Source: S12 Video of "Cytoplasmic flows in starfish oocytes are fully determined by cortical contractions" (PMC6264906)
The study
The authors combine live imaging, image analysis and physical modelling of oocytes of the bat star Patiria miniata to study how changes in cell shape relate to movement of the cytoplasm during meiotic maturation, when a surface contraction wave occurs. Oocytes are about 180 µm across and maturation is induced with the hormone 1-methyladenine.

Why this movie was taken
To image the contractile proteins of the cell cortex in a live oocyte during the wave. No inhibitor is mentioned for this movie. Three panels show the same oocyte in one optical plane: left, actin filaments labelled with Utrophin-mCherry (cyan); middle, myosin II heavy chain tagged with GFP (magenta); right, overlay. The paper says 2D fluorescence was taken on a confocal microscope. The printed clock runs from 00:00 to 12:30 min over 51 frames, so about 15 s per frame if evenly spaced. Scale bar 40 µm. The dark round area and the bright spots inside the cell are not identified for this movie, nor are the cell's poles marked.

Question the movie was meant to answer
How are actin and myosin II distributed in the oocyte, and does this change over time?

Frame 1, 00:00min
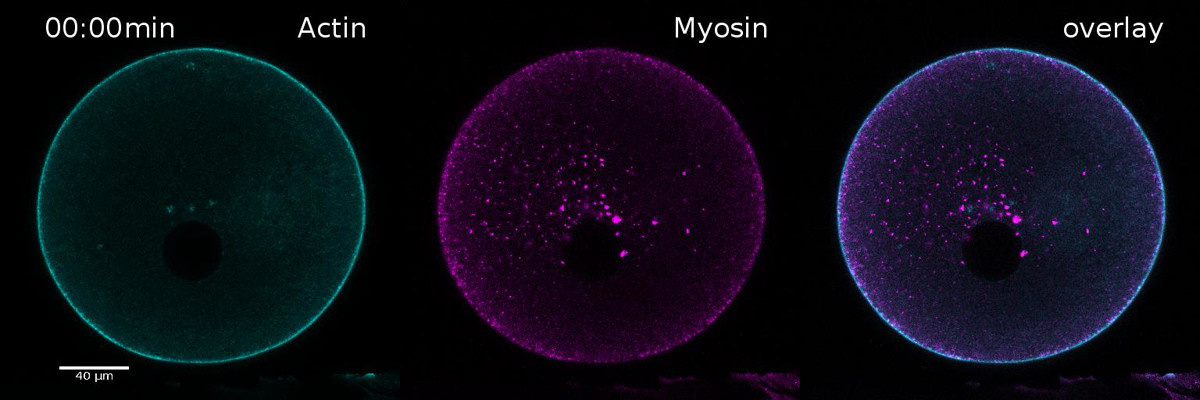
The oocyte is a single giant cell whose shape depends on its cortex, a thin layer of actin filaments under the plasma membrane that myosin II can pull on to create tension. After 1-methyladenine restarts meiosis, a band of cortical contraction sweeps across the cell. In starfish oocytes, other work links this wave to falling Cdk1–cyclin B activity, which releases Rho, the switch that activates myosin and builds actin. The wave runs from the vegetal to the animal pole (PMC5636809). The movie asks whether actin and myosin II redistribute along the cortex as this happens.

For now the cortex looks relaxed or evenly tensed, since the cell is only about 4% longer than wide, with no local flattening or furrow. Utrophin-mCherry marks a thin, continuous actin shell around the whole circumference. Myosin II lies at and just beneath it as a looser, grainy layer, already about a third stronger on the side where the clumps lie than on the opposite side. This is a broad gradient, shared by the cytoplasm just beneath, so it does not by itself show an engaged contractile network.

Myosin-GFP also gathers in bright spots deep in the cytoplasm, mostly on one side of the round dark body; these may be aggregates or vesicle-associated pools. The dark body, roughly 35 µm wide, excludes both probes. It could be an oil droplet left by microinjection, or possibly a nucleus, but this frame cannot settle that.

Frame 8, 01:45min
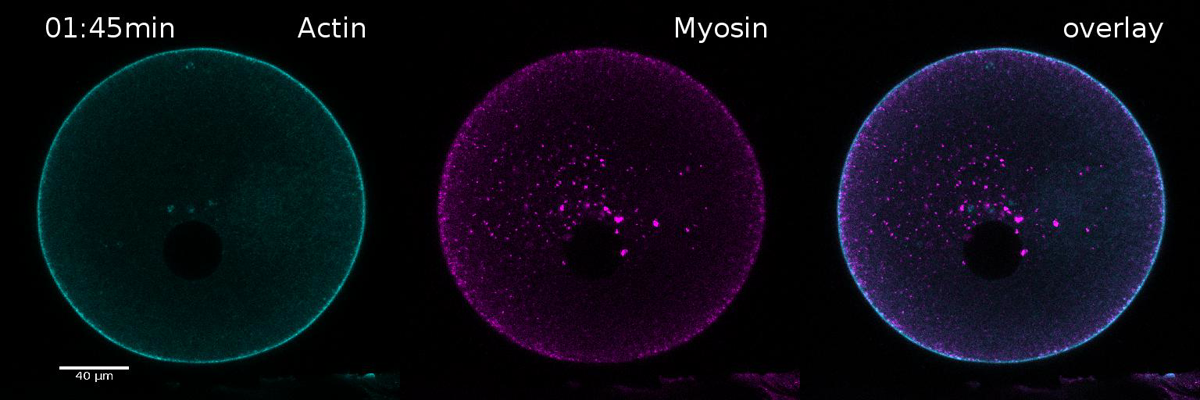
The oocyte is still mechanically quiet. Over this 1 min 45 s its outline stays round, and neither actin nor myosin II builds up into a band anywhere along the cortex, so the contraction wave has not visibly begun in this plane.

The cytoplasm is also at rest. The large myosin clumps keep their places beside the dark body and relative to one another, while a few smaller spots shift slightly or flicker, as expected from local jostling or drift through the thin optical section. A deforming cortex should push cytoplasm along and carry these clumps with it, so they can serve as flow tracers later.

A diffuse Utrophin haze persists on one side of the cell, where myosin spots are sparse. It may be the region of the dispersed nucleus, which would put the animal pole on that side, but this is a guess. Because the wave normally follows nuclear breakdown, the sharply bounded, unchanging dark body is more likely an injected oil droplet than an intact nucleus.

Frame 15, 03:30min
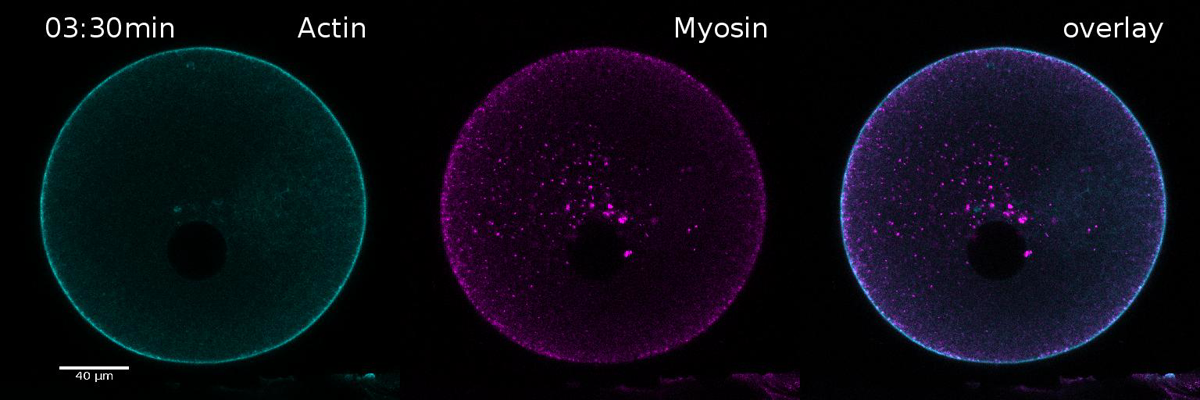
The oocyte is taking its first mechanical step. After holding still until about 02:30, the dark body and the myosin clumps beside it start to move together toward the haze side, covering about 2 µm by 03:30, with the shift growing frame by frame. The cortex on the clump-rich side moves inward slightly less, while the opposite cortex barely moves, so whole-cell drift alone does not explain it. One large clump on the haze side also fades after 03:00, probably carried out of the optical plane.

Because the body and clumps move as a group, bulk cytoplasmic flow is likelier than motor transport of individual clumps. Tension on the clump-rich side is probably pushing the contents across. If the haze marks the animal side, that fits a wave starting at the vegetal pole.

The actin cortex changes in the same place and at the same time. Utrophin on the clump side turns upward from about 03:00 and stands some 7% above its starting level, while it slips slightly below that level around the rest of the shell. The contrast is too faint to catch by eye, but it is what local actin assembly, or crowding as that cortex shrinks, would give. Myosin at the cortex has not measurably changed, so the first tension may come from activating myosin already there.

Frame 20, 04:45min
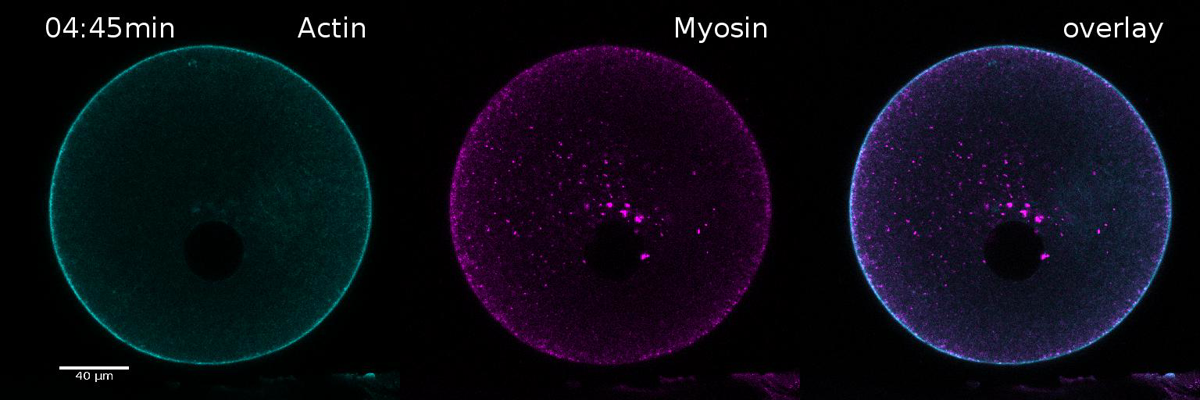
The oocyte's cytoplasm is now clearly flowing. The dark body and its myosin clumps travel together about 10 µm toward the haze side in 75 s, several times the shift seen by 03:30. Smaller spots near the clump-side cortex move about as far. The cortex advances about 5 µm on the clump side but only about 3 µm on the haze side, where nearby spots also move just a few micrometres. Some whole-cell drift is therefore included, but the interior is also moving relative to its shell.

The cell shortens slightly along this flow and becomes nearly circular. Stronger tension on the clump side would explain both changes: raised pressure drives cytoplasm away, and volume is conserved by slight widening or by return flow outside this plane.

The clump-side cortex is now enriched in actin. Utrophin there is about 20% above its starting level, while the haze-side cortex has fallen about 10% below it, and the rim is no thicker in section, so a change of focus is an unlikely cause. Myosin rises only about 7% at the same place. The cap of contraction therefore coincides with actin accumulation, through assembly or through crowding as the cortex shrinks and draws material from the cortex ahead of it, with a much smaller gain in myosin.

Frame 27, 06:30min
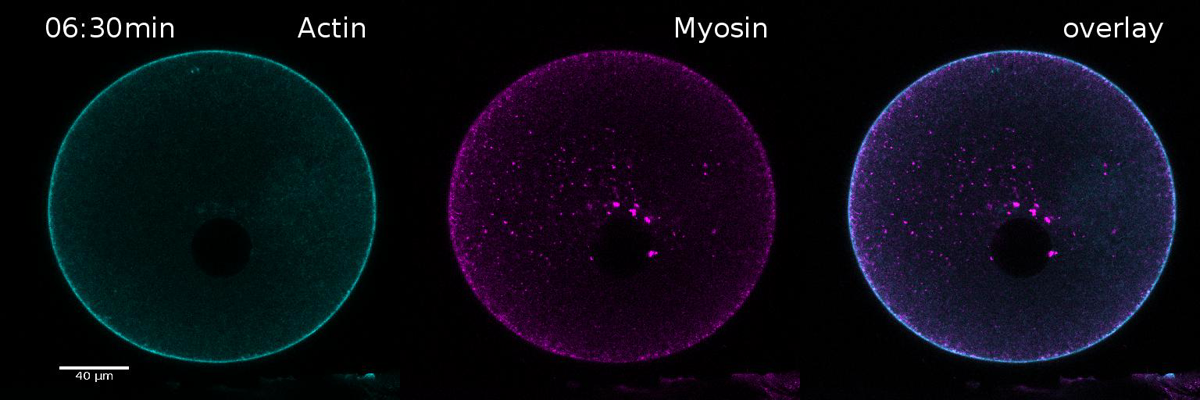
The oocyte's cortex is now contracting around its middle, stretching the cell along the clump-to-haze axis. From 04:45 to 06:30 that axis lengthens by 3–4 µm while the perpendicular width shrinks by about 4 µm. This reverses the earlier slight shortening, as expected if a band of tension has left the clump-side pole and reached the equator. The zone of flattened cortex moves the same way, from the clump-side flanks to just short of the equator on both sides.

The cytoplasmic flow moves forward and then fades. By 06:00 spots near the clump end have almost stopped, while those in the haze half still advance 7–8 µm, and the dark body has gained about 4 µm relative to the cell. Between 06:00 and 06:30 the body eases back by 2–3 µm, about half of it whole-cell drift. A band at the equator would squeeze contents both ways, leaving little net flow at the centre, so the slowing fits the wave's passage rather than simple relaxation, which would restore roundness.

Utrophin shows this band directly, though faintly. Its crest leaves the clump pole after about 05:00 and runs down both flanks, so that by 06:30 the cortex near the equator is about 10% above its starting level while the clump pole is fading. Cortical myosin is also up by some 5–10% across the clump-side half.

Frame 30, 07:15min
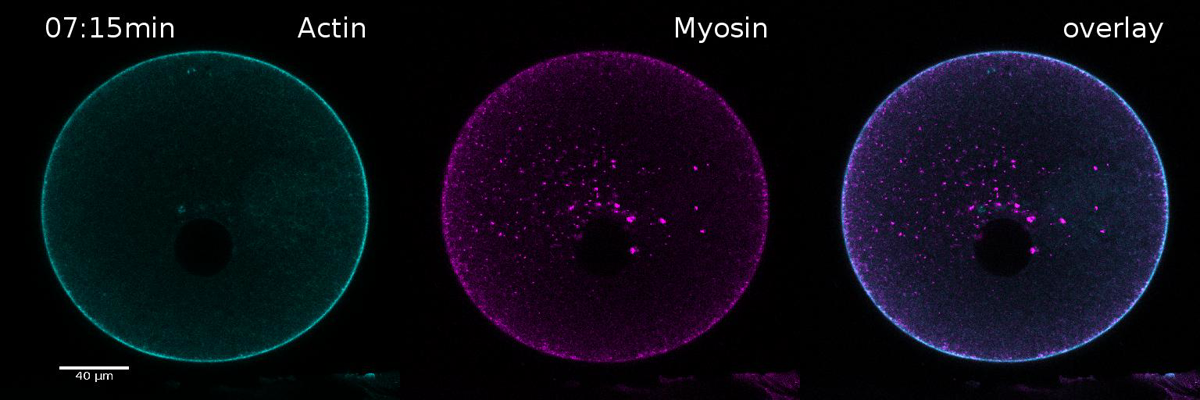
The oocyte's cytoplasm now flows strongly back toward the clump-rich side. Over these 45 s the dark body and adjacent myosin clumps travel about 10 µm that way, while the whole cell drifts only about 4 µm, leaving a steady return of roughly 6 µm relative to the cortex. Spots closer to the cell's two ends return only about 2–4 µm, so the interior flows fastest near its centre, as expected for pressure-driven flow in a closed shell.

The oocyte keeps its elongated outline, so simple rounding up is an unlikely cause. More probably, the contracting band is crossing the equator and now squeezes the haze-side half, driving contents into a relaxing clump-side half. This supports the proposed direction of travel.

The actin cortex agrees. Utrophin crests at the equator at about 07:00, on one flank slightly later than on the other, and the clump-side pole has dropped below its starting level, so the band has a rear as well as a front. The haze-side cortex, which had dimmed by more than 10% by 06:00, climbs to about 20% above its start by 07:15. Myosin at the cortex is up about 10% over the flanks and the haze side. More myosin spots appear around the dark body, probably carried into the optical plane rather than newly assembled.

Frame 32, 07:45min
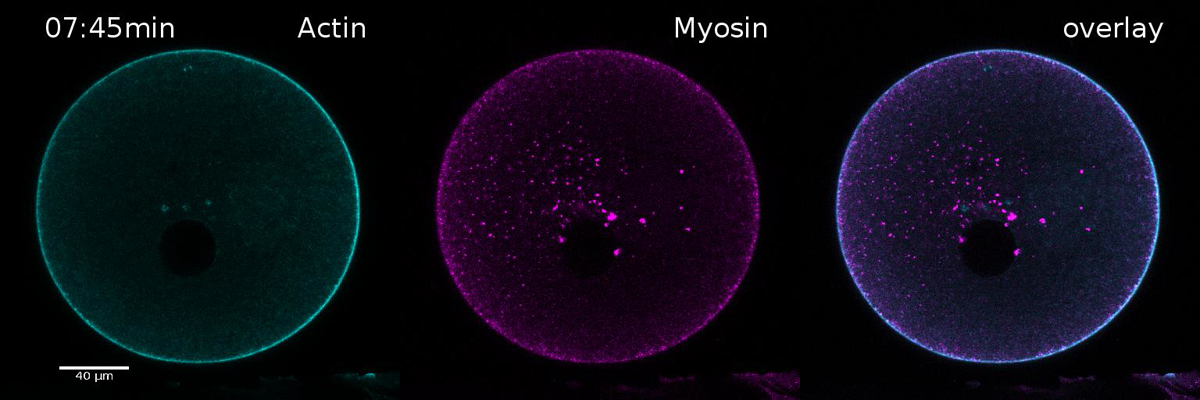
The oocyte is still pushing cytoplasm back toward the clump-rich side, and it has now begun to round up. In 30 s the dark body moves about 9 µm that way, some 5 µm beyond the drift of the whole cell, so the return flow is at least as fast as before. Spots nearer the haze-side cortex outrun that cortex by only about 3 µm.

The clump-to-haze axis shortens by about 2 µm, with the haze-side cortex moving inward more than the opposite cortex retreats, while the perpendicular width grows by about 1 µm. This mirrors the early shortening on the clump side, as expected if tension is now nearing the haze-side pole. Elastic rounding could contribute.

Utrophin is plainly gathering along the haze-side cortex, about 30% above its starting level at the pole, while its crest on the flanks has moved past the equator into the haze half. Myosin rises there too, by roughly 20%, though its grainy layer makes this harder to see. Both contractile proteins are therefore accumulating ahead of the closing band, by recruitment or by crowding of a shrinking surface. Small Utrophin foci beside the dark body become clearer and travel with the flow, probably entering the optical plane.

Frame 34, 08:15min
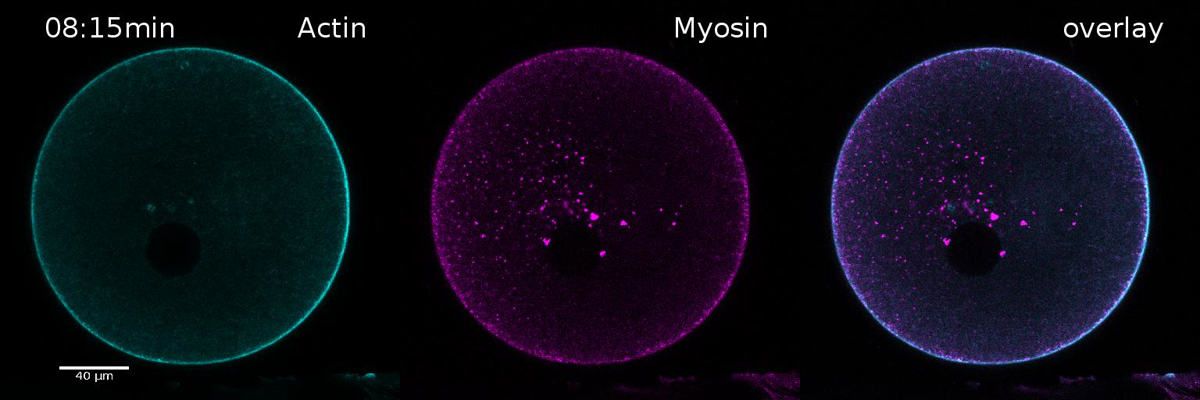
The oocyte is still driving cytoplasm toward the clump-rich side, and its cortex has now brought the cell almost back to round. In 30 s the dark body moves about 8 µm and the largest neighbouring clumps up to about 10 µm, of which roughly 4–5 µm is whole-cell drift, so the return flow continues at a similar or slightly lower rate. The haze-side cortex moves inward about 6 µm while the opposite cortex yields only about 3 µm, and the perpendicular width grows by 1–2 µm. That asymmetry fits tension concentrated near the haze-side pole, though elastic recovery may share the work.

Actin and myosin are accumulating together at this pole. Utrophin there is now about 45% above its starting level and myosin about a third above, while on the clump-side cortex Utrophin has sunk some 15% below its start. The signal under the rim and in the deeper cytoplasm changes much less, so general brightening does not explain it. Rho-driven actin assembly and myosin recruitment would fit; myosin recruitment to the contracting cortex has been measured in other starfish oocytes (PMC5636809). A shrinking cortex could also crowd what it already holds, and this movie cannot separate the two.

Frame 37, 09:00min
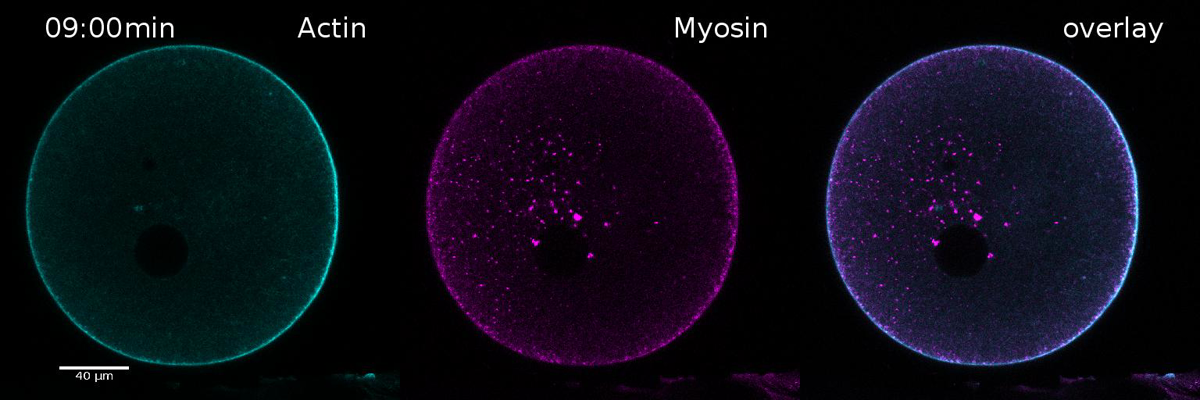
The oocyte's haze-side cortex is now flattening under tension, so the contraction has probably reached that pole. In 45 s this cortex moves inward about 6 µm while the opposite side yields only about 3 µm. The axis shortens by 3–4 µm and the cell widens by about 2 µm, making it about 5 µm wider than long. Elastic recovery alone should stop at round, so this overshoot and the blunt pole favour active contraction there.

The return flow continues but slows. Large clumps move up to about 10 µm, nearly half of it cell drift, with smaller steps each frame; the dark body lags at about 7 µm. The flow is probably running down as little cortex remains to be contracted.

The two contractile proteins are near their highest levels at this pole: Utrophin about 60% and myosin about 50% above their starting values, with fine striations perpendicular to the surface in the myosin layer. The enrichment fades within about 50 degrees of arc on either side, beyond which Utrophin is below its start, so the band has closed into a cap. Joint accumulation is clear; whether it reflects recruitment, or crowding and folding of the shrinking surface, is not.

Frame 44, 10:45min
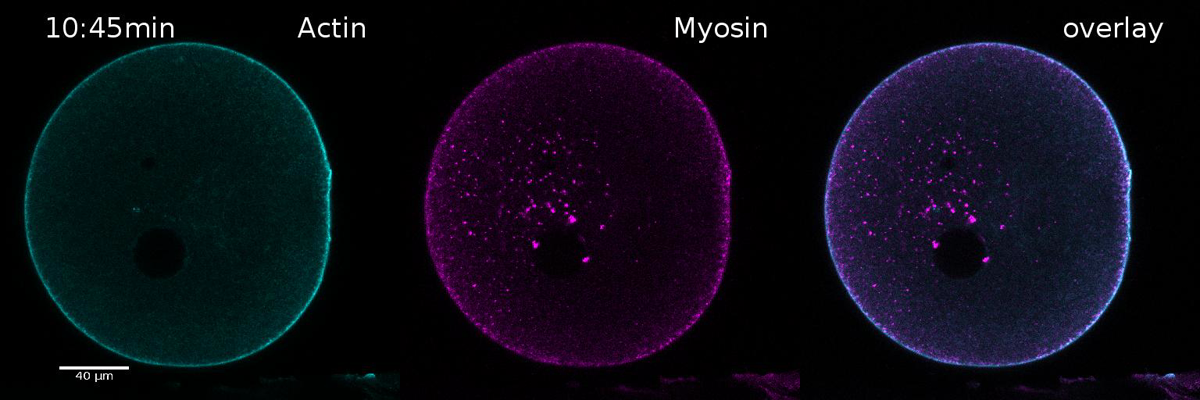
The oocyte's haze-side pole is now held flat under tension while the cytoplasmic flow runs out. This cortex moves inward by about 4 µm, almost all of it by 10:00, while the opposite cortex barely moves and the cell widens by about 2 µm. The large clumps drift up to 3 µm toward the clump side, mostly in the first 30 s, then stay put. With the shape nearly fixed, no pressure difference remains to drive flow.

From about 09:30 the flattened cortex gains angular edges, and by 10:45 it is a slightly dented patch about 40 µm wide, with a small kink at one margin. A contraction converging on the pole could leave a stiff or buckled cap there, but tethering to the egg envelope could also make the corners. Nothing here is recognisable as a polar body.

Utrophin at this pole passes its maximum at about 09:15 and declines, though the cap still holds roughly a third more than at the start. It fades least at the kink, where myosin also stays concentrated, while both proteins slip back over the rest of the cap. The accumulation is therefore past its peak, as when a wave of activation ends, and the remaining bright focus could reflect continued recruitment or simple folding.

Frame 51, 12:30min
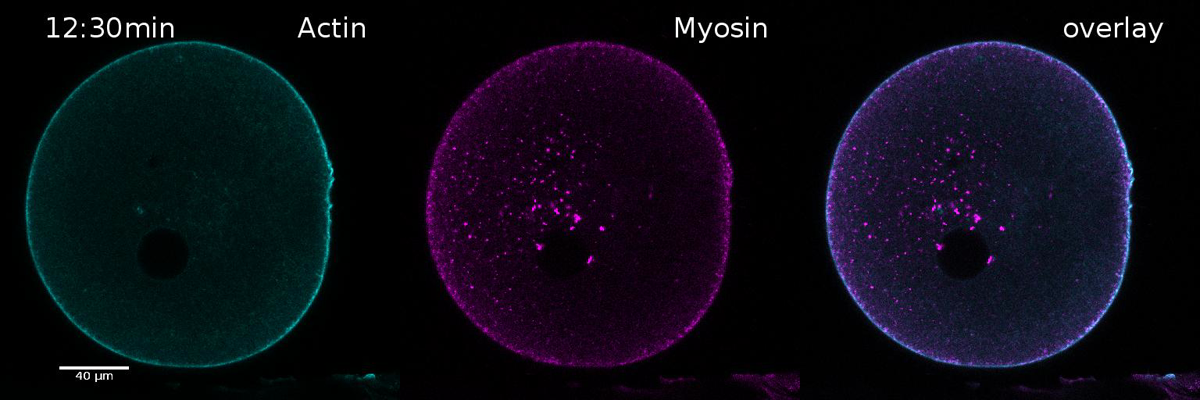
The oocyte has reached a mechanical standstill except at its haze-side pole, where the flattened cortex is wrinkling. Over 1 min 45 s the overall outline stays blunt there, and the dark body and large clumps shift only about 2 µm, partly with whole-cell drift. The absence of re-rounding suggests that tension, or a stiffened cap, still holds the pole.

From about 11:30 the single kink becomes several small folds, with another bump farther along the cap. Surface compressed by the contraction may be buckling, though local actin-driven protrusion or attachment to the envelope could contribute. The folds might lie near the polar-body site, but no polar body is visible.

Utrophin and myosin both decline by about 10% at the folds, and somewhat more over the rest of the cap, yet both stay above their starting levels there. They therefore seem to leave together, without sign that actin outlasts myosin, and folding itself may concentrate what remains. Across the movie, both proteins stay cortical. A crest of Utrophin runs from the clump side along both flanks to this pole, followed by a dimmer cortex, with a weaker rise in myosin until the two converge here. The wave's path thus rests on actin as well as on shape and flow.

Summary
The oocyte's cortex, an actin layer that myosin II can pull on, encloses cytoplasm that must move when the cortex contracts. Until about 02:30 the cell was mechanically quiet. The dark body and myosin clumps then moved together toward the haze side, most strongly from 03:30 to 05:30, while the cell shortened slightly and Utrophin rose on the clump-side cortex. By 06:30 the cell had lengthened along this axis and narrowed across it, and the Utrophin crest was near the equator. From about 06:15 the contents began to return toward the clump side, fastest from 06:45 to 08:15. The haze-side cortex moved inward and gathered both proteins, leaving the cell wider than long by 09:00. After about 10:00 flow nearly stopped, and the flattened pole buckled into small folds by 12:30.

This sequence fits a contraction travelling from the clump side to the haze side, squeezing cytoplasm first forward, then back. The crest and the zone of flattening travel together, at roughly 40 µm/min, close to the published 42 ± 8 µm/min for vegetal-to-animal waves (PMC5636809). The haze side is probably animal: in the study's other Utrophin movie a similar haze fills the former nuclear region, and the wave ends at the polar body there.

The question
The movie answers it. Utrophin-labelled actin forms a thin, continuous shell at every time, with myosin II as a grainy layer at and beneath it, denser on the clump side at first, plus bright clumps inside the cytoplasm. No filamentous actomyosin network is resolved in the interior, which supports a cortical source of force.

The distribution does change. Utrophin rises about 20% at the clump pole near 05:00, crests at the equator near 07:00 and reaches about 60% above its start at the haze pole near 09:00. Cortex ahead of the crest first dims by more than 10%, and cortex behind it falls about 20% below its start. Myosin rises only about 10% on the clump side and flanks, apparently slightly later than actin, but about 50% at the haze pole. The early changes are too faint for the eye and come from one oocyte. Crowding of a shrinking surface could produce part of the gain, and bleaching part of the late loss.

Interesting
1. Myosin clumps stay concentrated on the clump side, leaving the haze side sparse, and the cortical myosin is denser there too at the start. The clumps could be aggregates excluded from former nuclear territory. The asymmetry is clear in this plane, its cause a guess. Imaging from before nuclear breakdown, with a DNA dye and a vesicle marker, would test this.

2. The interior does not fully return. The dark body ends about 10 µm nearer the clump-side cortex than at 00:00, partly because the cell stays shortened. Its section also narrows from about 34 to 28 µm after 06:45, so it probably moves out of the plane as well. A cortex held under tension at the pole could keep cytoplasm displaced. I am moderately sure; three-dimensional imaging for longer would show whether the shape and contents recover, and laser cuts would test tension.

3. The haze-side pole wrinkles after flow stops, with Utrophin and myosin both still enriched in the folds while declining. The surface could be buckling, making actin-rich protrusions or pulling on the envelope. The folds are certain, their cause is not. A membrane marker would separate folding from recruitment, envelope removal would test attachment, and longer imaging would show whether a polar body forms there.

